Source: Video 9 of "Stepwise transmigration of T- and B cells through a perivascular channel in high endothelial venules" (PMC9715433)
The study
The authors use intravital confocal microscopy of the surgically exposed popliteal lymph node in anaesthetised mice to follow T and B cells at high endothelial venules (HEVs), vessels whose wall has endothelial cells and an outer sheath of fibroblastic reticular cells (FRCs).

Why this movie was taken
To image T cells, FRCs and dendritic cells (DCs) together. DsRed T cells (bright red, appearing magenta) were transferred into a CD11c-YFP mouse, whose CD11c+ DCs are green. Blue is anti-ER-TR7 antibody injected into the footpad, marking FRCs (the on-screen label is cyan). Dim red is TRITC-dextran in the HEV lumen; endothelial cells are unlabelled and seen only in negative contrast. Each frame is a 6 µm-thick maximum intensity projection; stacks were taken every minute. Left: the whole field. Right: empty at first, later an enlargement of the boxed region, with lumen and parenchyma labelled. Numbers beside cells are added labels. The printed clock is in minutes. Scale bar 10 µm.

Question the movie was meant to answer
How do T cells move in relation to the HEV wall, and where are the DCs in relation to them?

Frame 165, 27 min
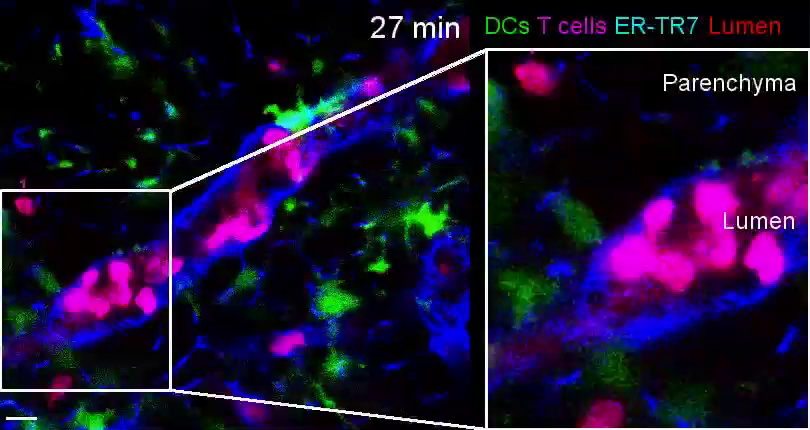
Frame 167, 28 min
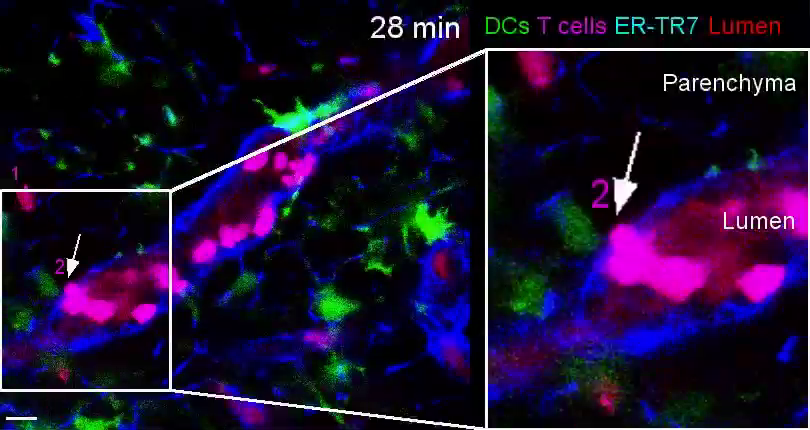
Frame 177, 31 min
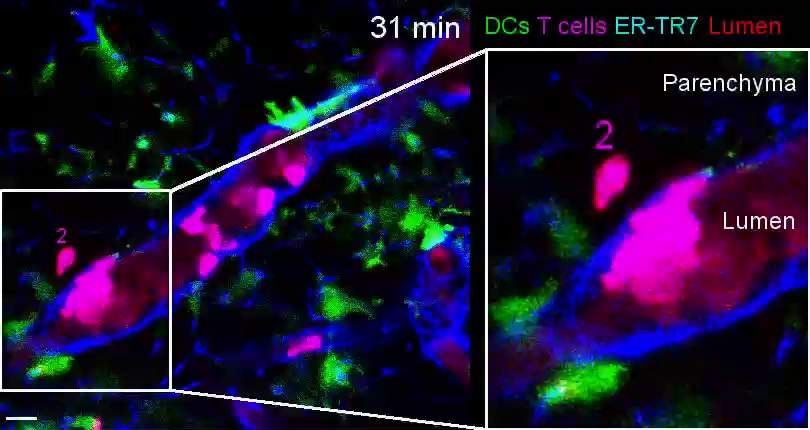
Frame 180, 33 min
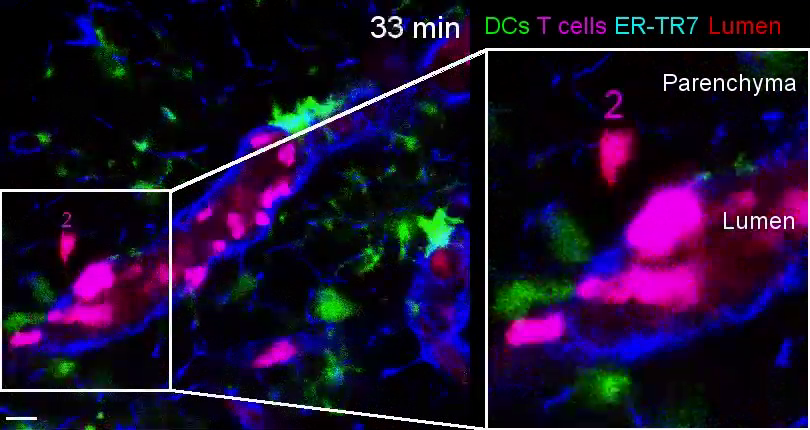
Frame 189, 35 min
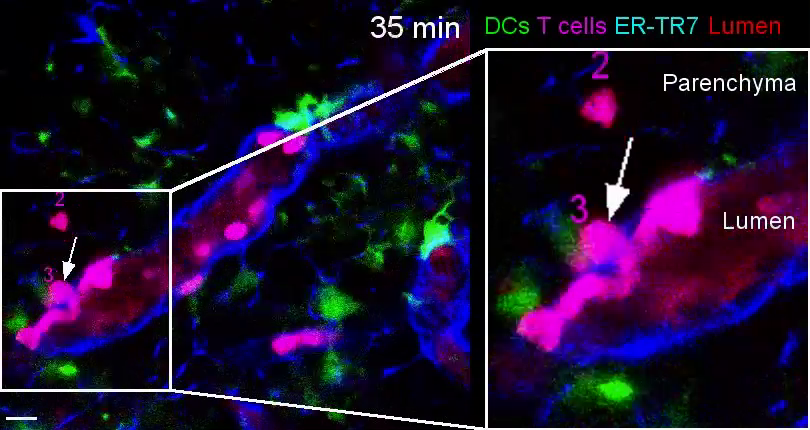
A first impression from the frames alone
T cells that exit alone head into the parenchyma, whereas T cells of the train turn along the outer face of the sheath. Seen: T cells 1, 2 and 6 move away from the vessel after exit, each covering about 15-20 µm into the parenchyma. T cells 3, 4 and 5, which leave as a train at 34-41 min, instead follow the outer sheath toward the narrow end, in the narrow space between FRC sheath and DC. Inference: the train may share a perivascular track, follow the cell ahead, or be deflected by the DC, whose profile beside the exit is larger at 36-41 min. The background does not predict a path choice that differs between bursts and single exits. Six cells is a small sample.

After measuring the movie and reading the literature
Exit path splits in six cells, rule unproven
Of six T cells that left a lymph node vessel through one shared gap, the three that left close together all headed along the vessel wall and the other three headed outward, but six cells in a thin flat view cannot show that bunching decides the path, and a second movie did not show it.

The tests that would decide this, tracks in depth, many more exits and DC removal, could not be run on this movie.

A high endothelial venule is wrapped by a fibroblastic sheath, and T cells often leave through the same gap in it. The first reader saw that three cells leaving alone went outward, whereas three leaving close together turned along the sheath.

The difference in heading is there in two dimensions. Cells 1, 2 and 6 (3 of 3) head 92-126 degrees; cells 3, 4 and 5 (3 of 3) head 198-218 degrees, near the wall direction of 219-232. But only cells 3 and 4 stay within 4 um of the sheath. Cell 5 crosses toward the dendritic cell and reaches 9.5 um; early on it is as far out (6.0 um) as cell 2 (6.3 um). Cell 3 is hard to tell from a chain of neighbouring T cells at 36-37 min. Cells 3, 4, 5 and 6 dim, which suggests movement out of the 6 um slab.

The link to bunching is not supported. A perfect split of six has p = 0.1 even before grouping after the fact, and the three cells are consecutive, so any slow local change would do the same. The 5 min gap before cell 3 is not far from the 8 min before cell 2.

The dendritic-cell link is weak. Green area is 2,405 px at 20-30 min and 2,047 px at 36-41 min; it is higher at 38-40 min, and an arc forms at 38-43 min, but cell 3 had turned by then. Green next to the exit does not separate the groups.

Other movies do not show the rule. In V7, 0 of 7 cells turn along the wall: five bunched cells head 18-61 degrees, two spaced ones 7 and 67. In V4, 1 of 3 widely spaced T cells runs roughly parallel to the wall, and another moves mostly in depth. These are other gaps without a DC label, so a local event here remains possible. The enlarged half of the movie repeats the first half.

Fig 5C shows these cells and Fig S2 plots speed after exit; I found no analysis of direction. Fig S10 was not opened. The paper cites low directional persistence near these vessels and shared exit ramps; those originals I could not read.

Seen: a heading split in six cells. Inferred: ordinary variation and changing surroundings (about 70%). Untested: every proposed cause.

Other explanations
1) DC deflection, 0.13. For: the DC forms an arc at 38-43 min, its area is higher at 38-40 min, and cell 5 overlaps it. Against: cell 3 turns at 35-36 min, before the arc; area over 36-41 min is not raised; occupancy next to the exit does not separate the groups; cell 1 touched the DC at 21 min and went outward. DC depletion could not be tested here.
2) Cell-following or shared abluminal track, 0.10. For: cells 3 and 4 take nearly the same path two minutes apart, and other cells move the same way inside or along the narrow end at 32-36 min. Against: cell 5 takes a wider path; 0 of 5 bunched cells in V7 turn along the wall.
3) Misassigned identity, 0.07. Cell 3 may be part of the chain at 36 min; with it removed the split is 3 against 2. Cells 4 and 5 are clearer. An unnumbered red profile lies at the narrow end at 21-22 min while cell 1 goes outward; whether it is outside the sheath is uncertain.

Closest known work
Nearest opened: PMC9715433, the source paper (passages). Same: these six cells, the shared exit, DC contact. Differs: no heading or burst analysis found. It cites Boscacci et al for low directional persistence of T cells within 20 um of HEV endothelium, and 'exit ramps' (its ref 11), which make varied headings and motion near the wall expected. I read these only as cited: PMC2692293 was unavailable and a search did not find Boscacci. PMC5289948 (opened, passages): HEV pockets and DC roles; no post-exit heading in the passages seen. PMC2933709 (not opened, search abstract): lymphocytes migrate along the reticular network after crossing HEVs. Left as new: only the 2D heading split of six cells at one gap.

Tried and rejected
Automatic segmentation of cells 3-5 failed because they merge with other T cells, so positions were set by hand. DC area as a trigger: not raised over 36-41 min, though higher at 38-40 min. Second pass as a replicate: same data. V6 and V8 as tests: too few followable exits. First drift script failed, rerun as a check. Distance from the sheath as the separating measure: fails for cell 5.

